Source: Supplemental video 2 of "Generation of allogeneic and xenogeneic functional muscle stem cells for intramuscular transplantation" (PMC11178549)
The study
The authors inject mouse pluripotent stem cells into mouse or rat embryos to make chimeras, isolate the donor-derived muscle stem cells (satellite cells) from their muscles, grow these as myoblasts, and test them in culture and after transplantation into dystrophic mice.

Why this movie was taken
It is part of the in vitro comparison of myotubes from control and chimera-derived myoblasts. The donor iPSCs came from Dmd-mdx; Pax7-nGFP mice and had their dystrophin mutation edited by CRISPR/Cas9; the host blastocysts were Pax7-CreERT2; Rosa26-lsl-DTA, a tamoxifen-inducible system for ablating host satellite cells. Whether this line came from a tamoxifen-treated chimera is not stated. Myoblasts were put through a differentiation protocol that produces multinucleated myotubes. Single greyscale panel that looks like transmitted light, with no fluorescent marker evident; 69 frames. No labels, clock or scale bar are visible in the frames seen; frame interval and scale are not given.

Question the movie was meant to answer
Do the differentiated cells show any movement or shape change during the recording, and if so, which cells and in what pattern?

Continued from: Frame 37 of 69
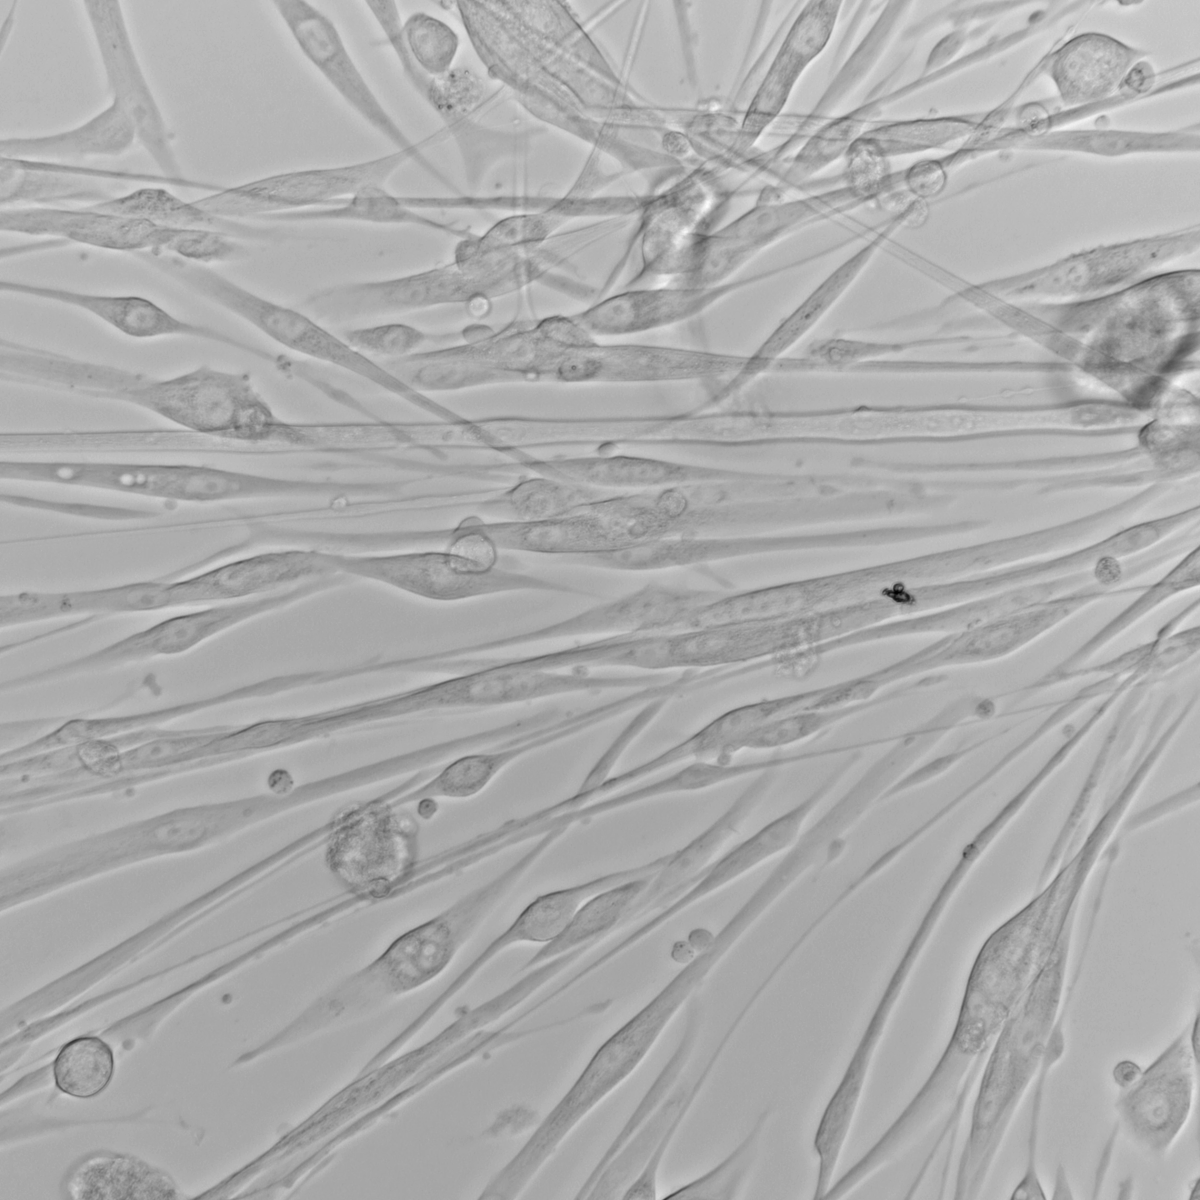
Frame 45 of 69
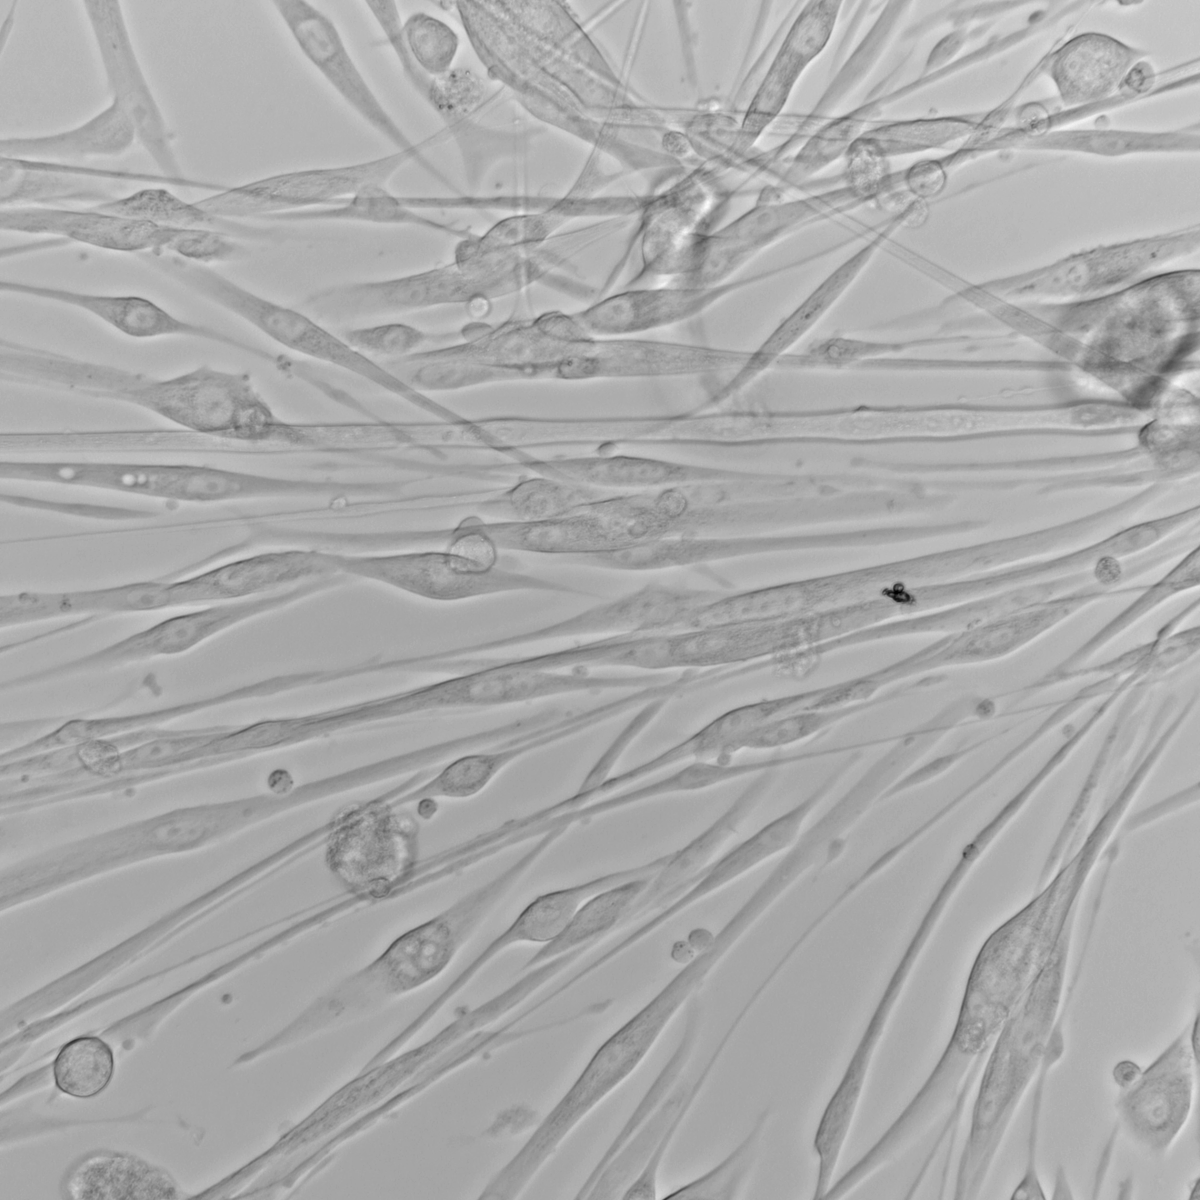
The myotube below the raised central mass twitches sideways twice in this interval, at frames 39 to 40 and again at frames 44 to 45. The broad myotube above the mass moves with it both times. The gap has shortened to about five frames, from six to eight earlier. The second swing is held over two frames and has not yet relaxed. The membrane or calcium store may be returning to threshold sooner; neither is measured.

Between the swings it slides along its axis at frame 42, and at frame 39 axial slide and sideways swing overlap. The vacuole-bearing fibre moves at frames 39 and 42 to 43, then misses its usual beat and stays relaxed at frames 44 and 45.

The outer cluster contracts at frame 40 and then falls quiet from frame 42, after firing every few frames until now. The short spindle cell jerks at frame 41 and recovers, while the speckled myotube keeps shortening about every three frames. One group speeding up while another stops argues against a single pacemaker for the culture.

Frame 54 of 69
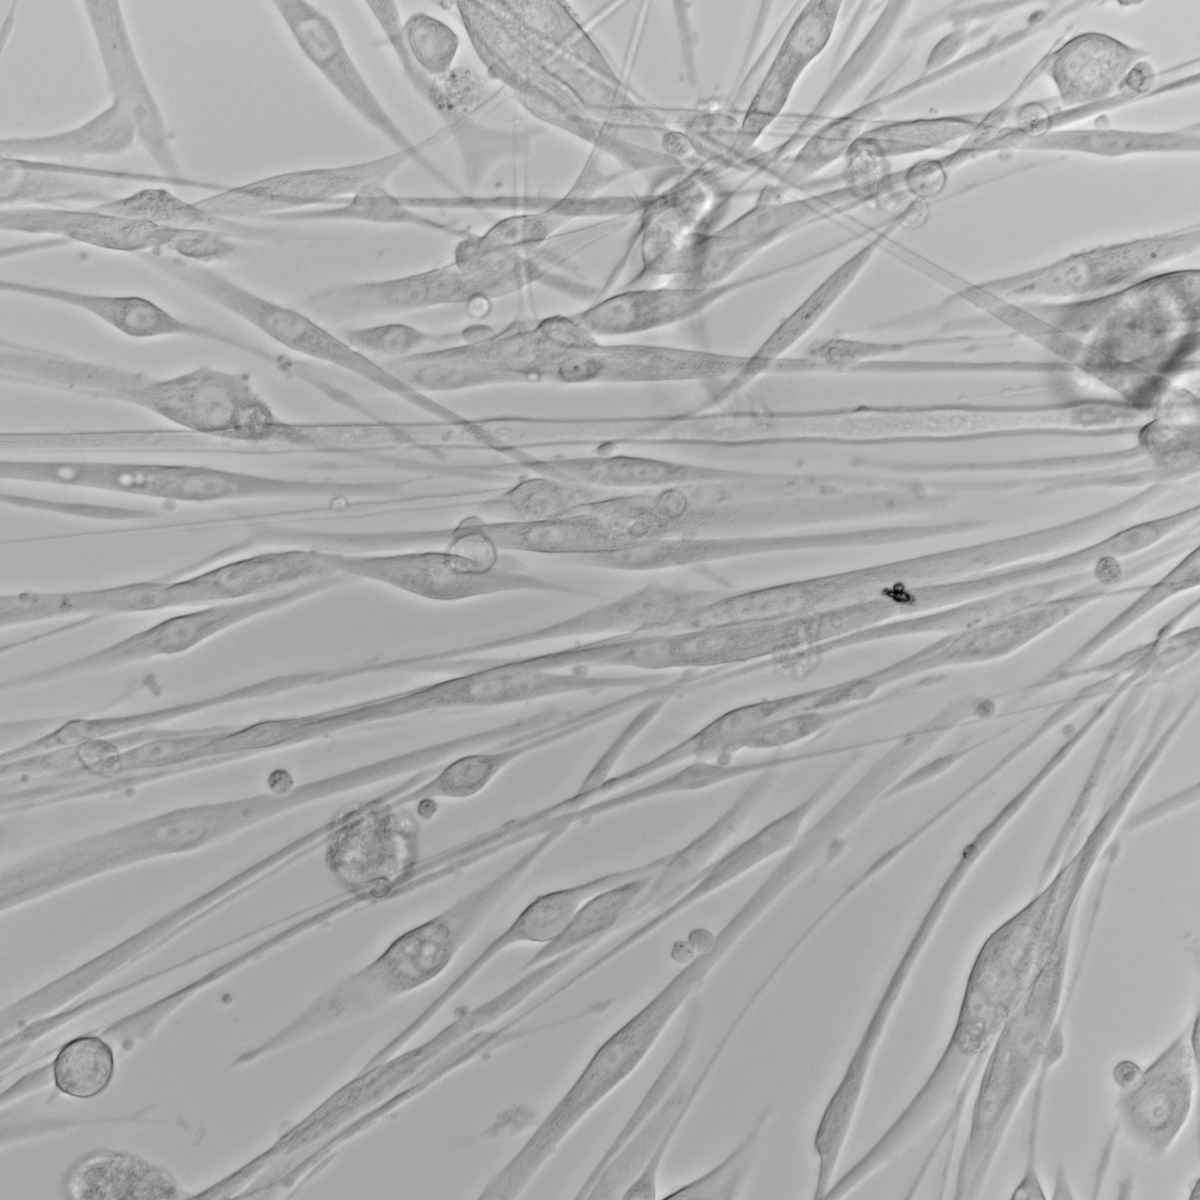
The myotube below the raised central mass relaxes at frame 46 and then twitches sideways twice more, at frames 47 to 48 and at frame 52. The swing at frame 52 is among its largest, yet it is back by frame 54. The broad myotube above the mass moves with it on both occasions. Swings now come three to four frames apart, about twice as often as at the start, with no loss of amplitude, so its calcium store is probably refilling between firings; that is not measured.

The faster axial slide returns at frames 47, 50 and 54, together with the vacuole-bearing fibre, after the missed beat.

The outer cluster contracts at frame 48 and again over frames 50 and 51, then lies still from frame 52. The short spindle cell and the multinucleated fibre near the round granular cell stay quiet, while the speckled myotube continues its short beats. Full recovery after each swing argues against contracture or detachment. The long myotube beneath and the oblique spindle cell still do not contract visibly.

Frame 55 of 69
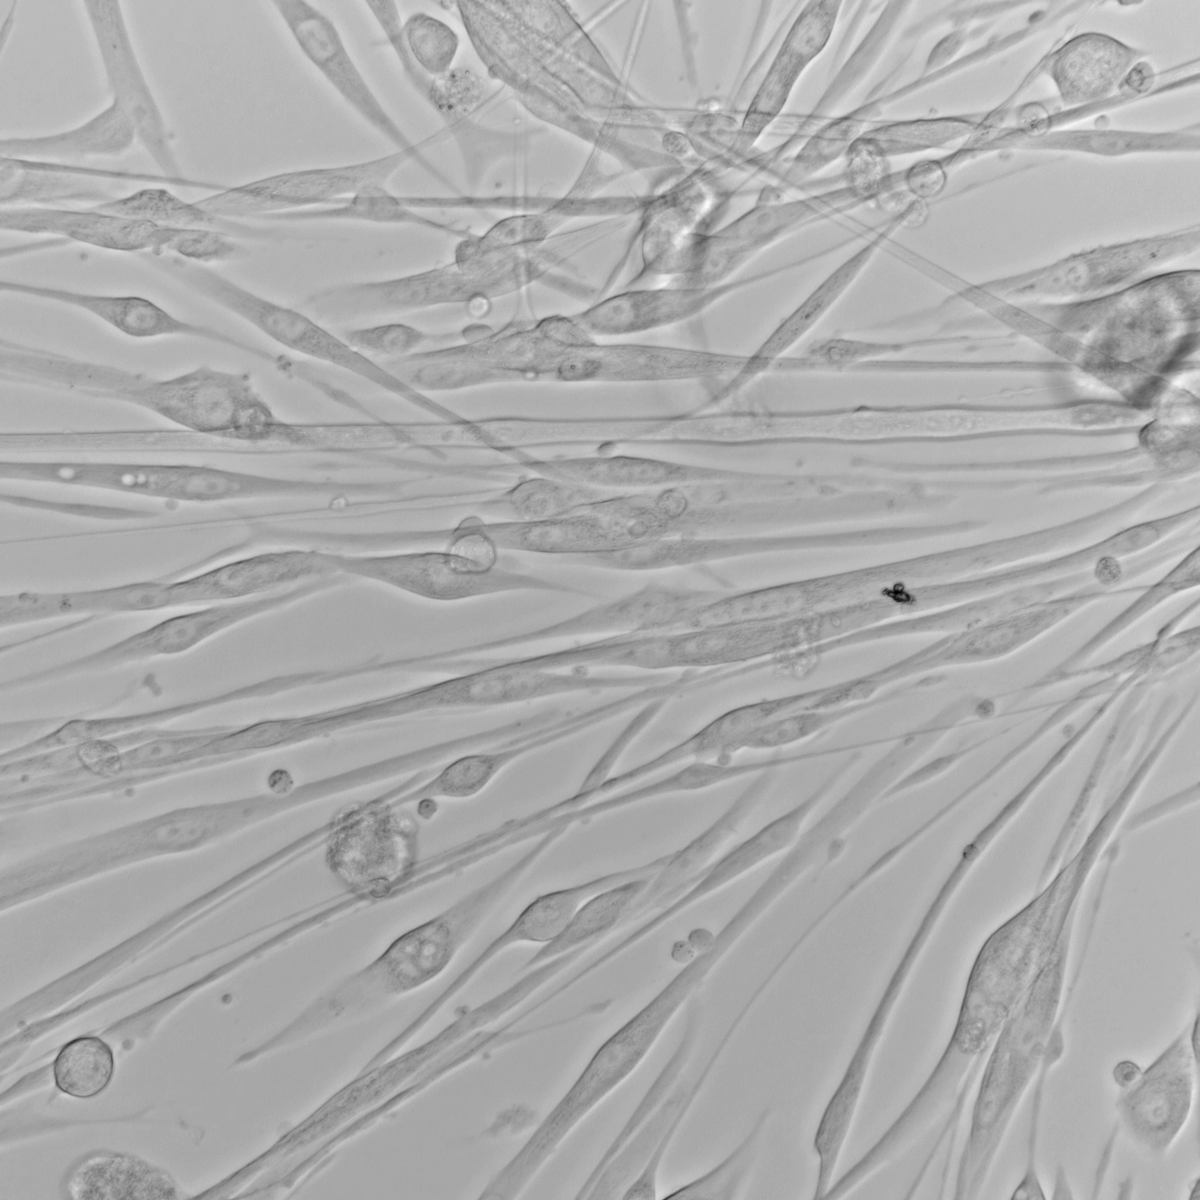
The myotube below the raised central mass returns to rest in this single frame step. At frame 54 its nucleus and refractile body had slid along the axis toward the larger mass. Now they are back, and the vacuole-bearing fibre returns with them, so the pair relaxes together as it moved together. The speckled myotube is also lengthening again after a contraction at frame 54.

The broad myotube above the mass, the outer cluster and the short spindle cell lie still. The step is therefore one of relaxation, with cytosolic calcium probably falling in the cells that were active, although it is not measured. The long myotube beneath keeps its parallel edges and its row of nuclei in place; being multinucleated and anchored still does not make it contract visibly.

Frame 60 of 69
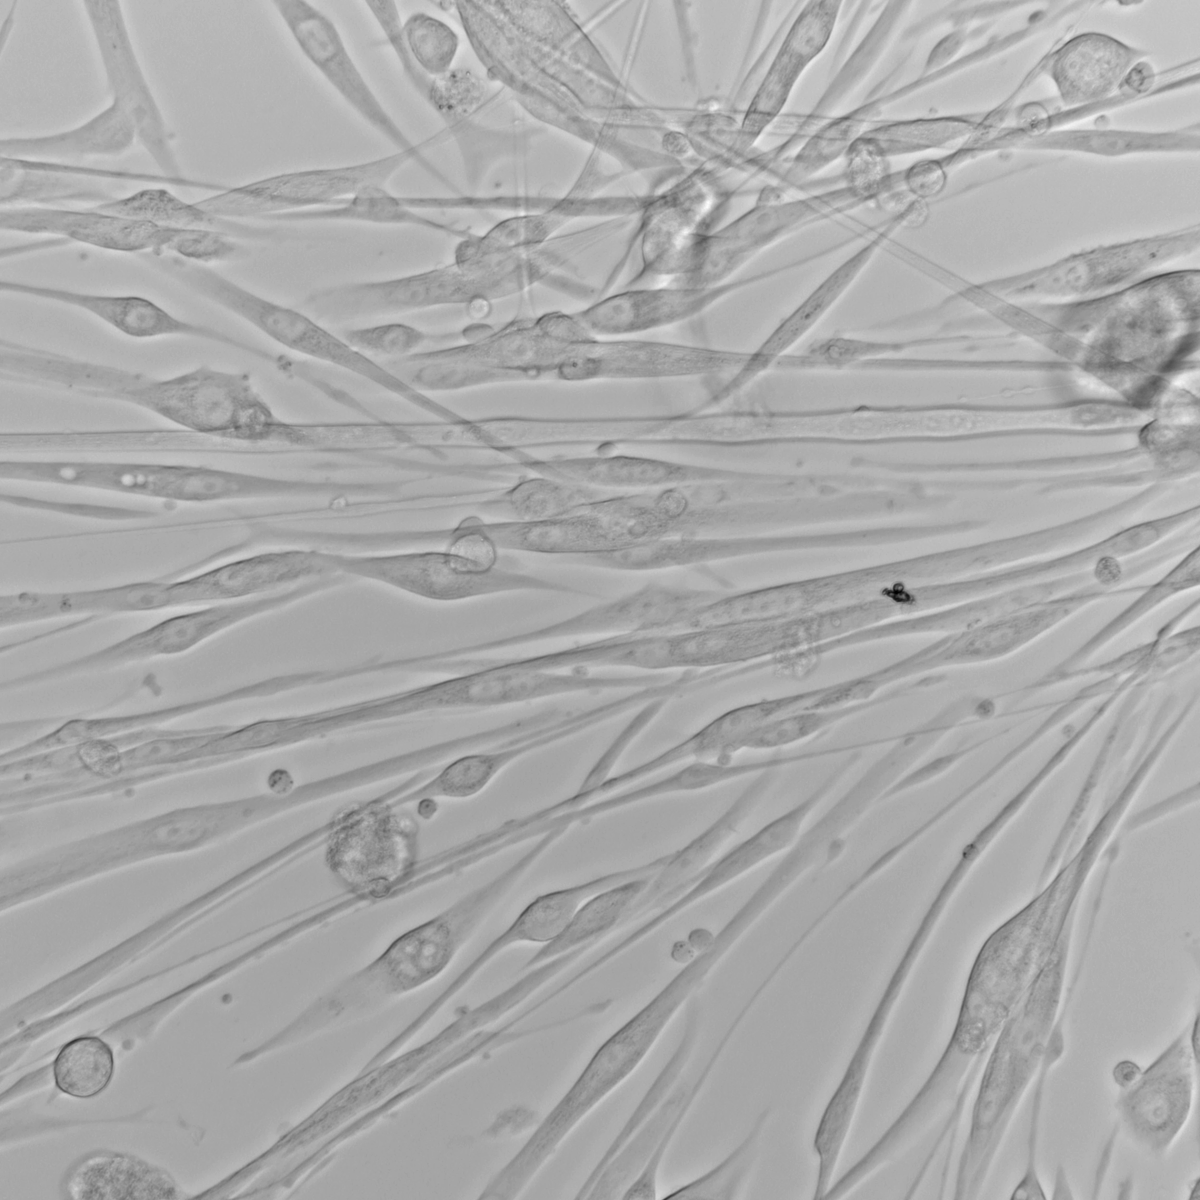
The myotube below the raised central mass twitches sideways at frame 56 and again at frame 60, four frames apart like the events just before, so its faster rhythm continues. The swing at frame 56 is among its largest and is over by frame 57; frames 58 and 59 are quiet. At frame 60 the nuclear region and upper-edge cell are displaced again and relaxation has not yet been seen. The broad myotube above the mass moves toward it at both peaks. Axial slides with the vacuole-bearing fibre come at frames 57 and 60, the second overlapping the swing.

Recovery within one frame step suggests quick calcium clearance and elastic recoil, perhaps helped by the axial pull that follows at once.

The lower part of the multinucleated fibre near the round granular cell contracts at frame 60, ending a silence of about forty frames. The cell at the lower margin, partly out of view, moves sharply at frame 58, and the speckled myotube contracts at frames 57 and 59. The outer cluster stays silent throughout. The long myotube beneath and oblique spindle cell remain nearly still.

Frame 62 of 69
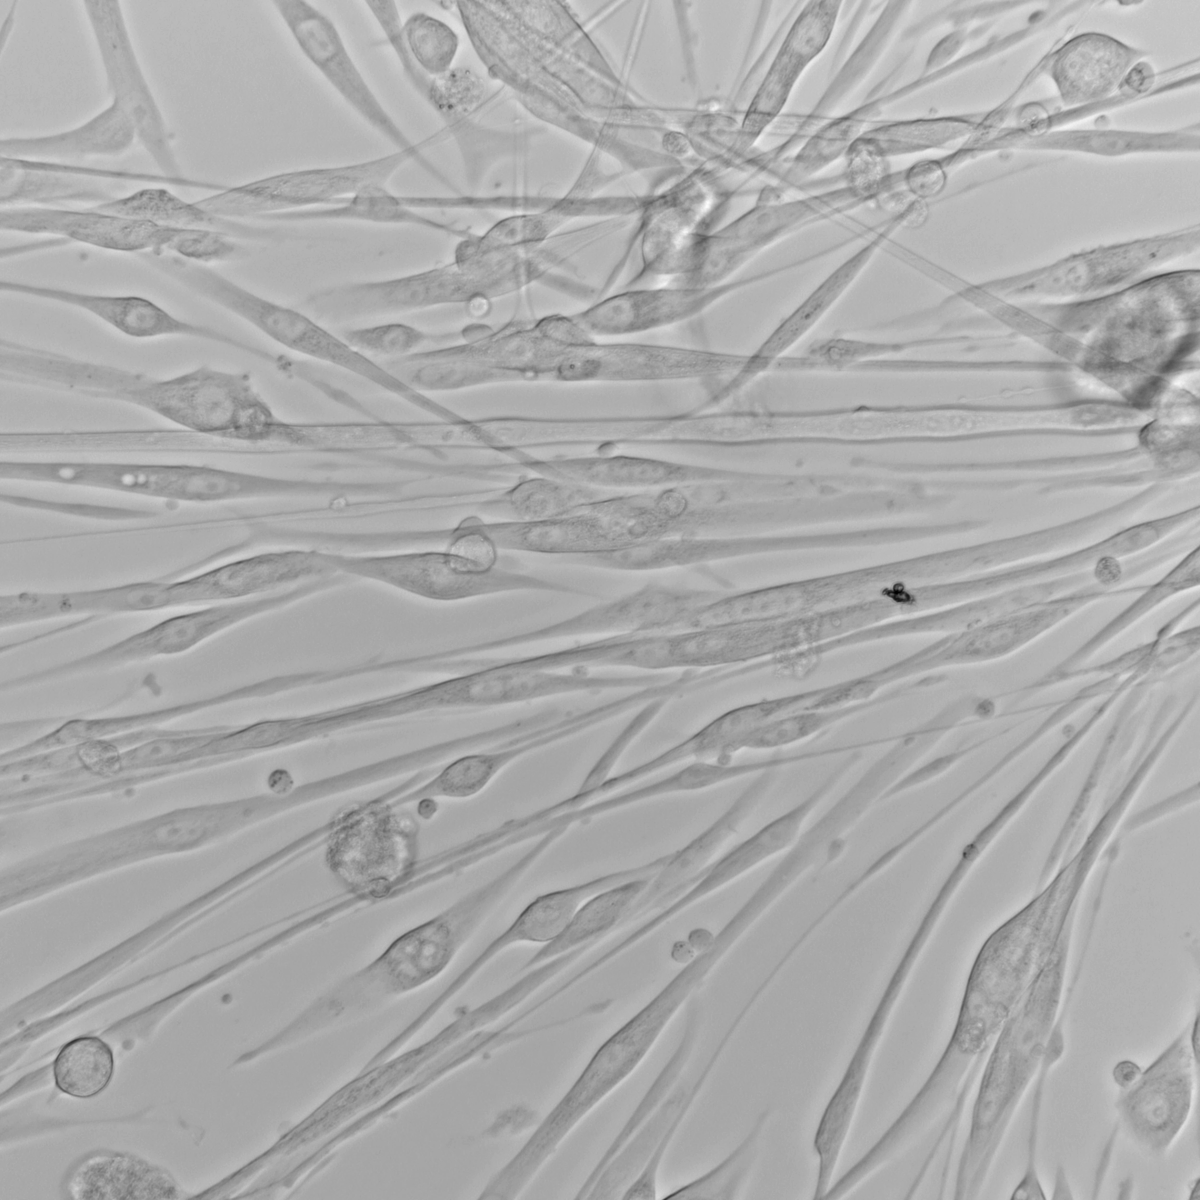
The myotube below the raised central mass relaxes from the twitch at frame 60, more gradually than after frame 56. About half of the sideways swing remains at frame 61 and a small part at frame 62, while the axial slide that overlapped it is gone by frame 61. The broad myotube above the mass returns with it. A slower return after one event than after another may reflect whether an axial pull follows and helps to reset the fibre, as it did at frame 57; slower calcium clearance is another possibility.

The multinucleated fibre near the round granular cell is still contracted in its lower part at frame 61 and partly relaxed at frame 62. The speckled myotube shortens at frame 62. The vacuole-bearing fibre relaxes and the outer cluster stays silent.

The out-of-focus processes that meet the lower myotube shift back with it, so force passes through these contacts in at least one direction. The oblique spindle cell does not move and the long myotube beneath barely does.

